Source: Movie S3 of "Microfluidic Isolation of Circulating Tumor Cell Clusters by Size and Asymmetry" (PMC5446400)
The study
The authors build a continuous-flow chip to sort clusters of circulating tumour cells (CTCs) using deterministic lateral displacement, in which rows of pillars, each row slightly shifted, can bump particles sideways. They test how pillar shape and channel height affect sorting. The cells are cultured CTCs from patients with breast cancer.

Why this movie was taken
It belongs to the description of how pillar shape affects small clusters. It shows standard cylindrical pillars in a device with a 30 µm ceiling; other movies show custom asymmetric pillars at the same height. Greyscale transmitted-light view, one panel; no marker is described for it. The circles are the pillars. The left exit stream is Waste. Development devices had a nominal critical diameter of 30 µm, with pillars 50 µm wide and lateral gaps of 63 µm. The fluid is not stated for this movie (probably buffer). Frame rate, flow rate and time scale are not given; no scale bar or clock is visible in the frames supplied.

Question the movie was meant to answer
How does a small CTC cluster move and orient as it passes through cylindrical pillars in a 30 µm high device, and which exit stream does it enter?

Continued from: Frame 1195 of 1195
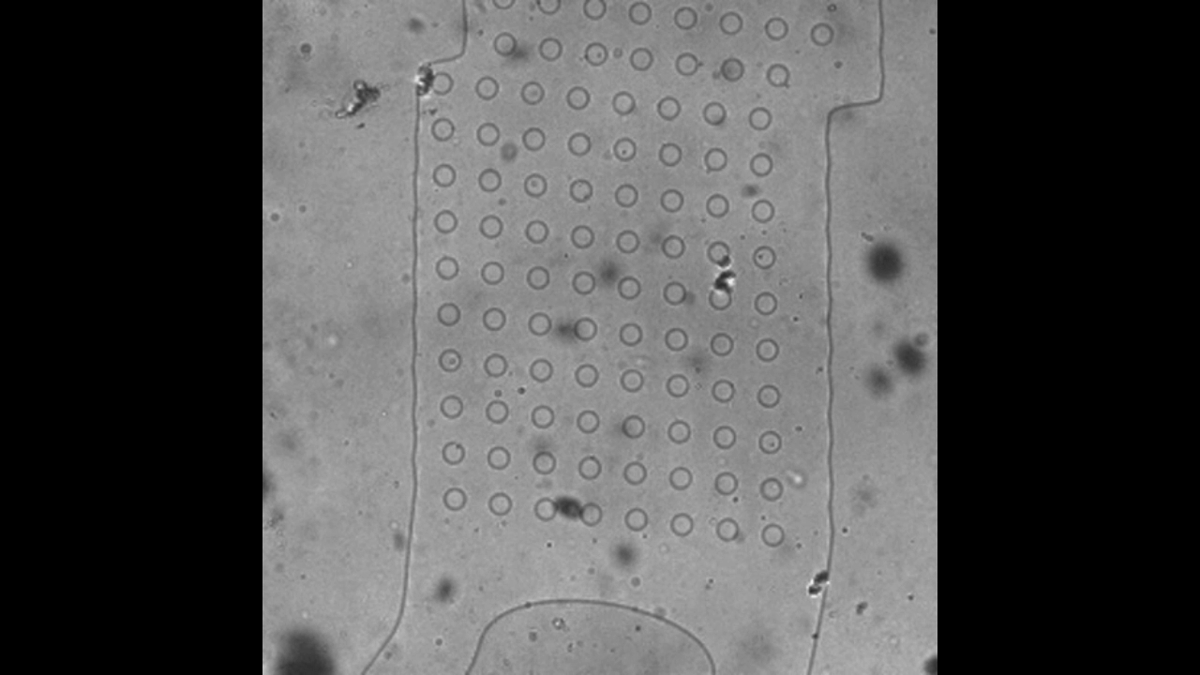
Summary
Deterministic lateral displacement bumps a particle along the shifted pillar rows if its effective size keeps it out of the slow stream beside each pillar. Otherwise the particle zigzags between columns. Here one tumour cell cluster, a bending chain about 75–90 µm long and 20–25 µm wide, passes through round pillars. It is already sliding round a top-row pillar in frames 1–17; the image is then held until about frame 55 while the authors highlight it. It passes the second pillar on the Waste side (about 121–163), is bumped at the third (about 190–230), and crosses to Waste at the fourth (about 285–325). It is bumped twice more (about 400–490), nearly stalls by 553, then folds to about 60 µm and pivots about its leading cells (586–607), so that its former trailing end leads. It rides two rows mid-gap, drapes over a pillar and crosses once more (about 767–850). It passes the last row at about 889–921 and is in the Waste outlet by 1042. Its cells stay joined throughout, so the cell-cell contacts probably act as flexible hinges. No frame rate is given, so true speeds are unknown.

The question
The cluster crosses to the Waste side of round pillars four times in about a dozen rows, with bumps in between, and enters the Waste stream. This resembles the irregular mix of bumping and zigzagging described for particles near the critical size [PMC12113680]. It has no fixed orientation: it turns across the flow at upstream shoulders, aligns along pillar flanks, and once swaps ends. These turns mostly rock back and forth, leaving a net turn of less than 180° through the array. The authors' caption attributes the failure to minimal rotation. In their Movie S2, at the same height, a cluster turns in one sense by more than a full turn over four asymmetric pillars and stays on the displaced side of all of them. That cluster is also about two to three cells wide, against one here, so the pair of movies does not isolate pillar shape. The movie answers clearly for exit (1042, with the view empty of clusters afterwards) and well for orientation. It answers only partly why: a width below the nominal 30 µm fits, but the step at 598–607 occurred with the cluster crosswise. One cluster gives no sorting rate, and ceiling height is not tested.

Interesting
First, the cluster pivots about cells held at a pillar face (586–607) and releases only at about 611–650. This could be brief adhesion or simply near-still fluid; a tiny body also nearly stops at a pillar's upstream face late in the movie. I am sure of the pivot, not its cause. Compare anti-adhesive coatings, and use rigid, chain-shaped particles as a control.

Second, the chain drapes, unwraps and folds without visibly losing cells (229, 339–367, 553–607, 767–850), its end-to-end length ranging from about 60 to 90 µm. In other work, clusters unfold into single-file chains to cross capillary-sized constrictions [PMC13197843]. Compliant junctions could lower its effective size, in addition to its narrow width. I am fairly confident of the bending and folding, less so of their effect. Compare native with lightly fixed clusters and weaken cadherin contacts with calcium chelation, imaging at higher magnification to confirm cell number and contacts.

Third, the cluster drifts roughly 300 µm toward Waste within the array, about one unit sideways for four downstream, although an ideal zigzag should follow the mean flow. A few much smaller bodies in the same movie mostly drift toward Waste too, by about 0.1–0.3 units per unit downstream. One that leaves the last row farther from Waste than the cluster did also turns toward the Waste side. So mean flow probably leans toward Waste, and much of the cluster's drift could be plain flow-following. The drift is clear; the small bodies are too few to measure the flow. Seed tracer beads alongside clusters and vary the outlet resistances.

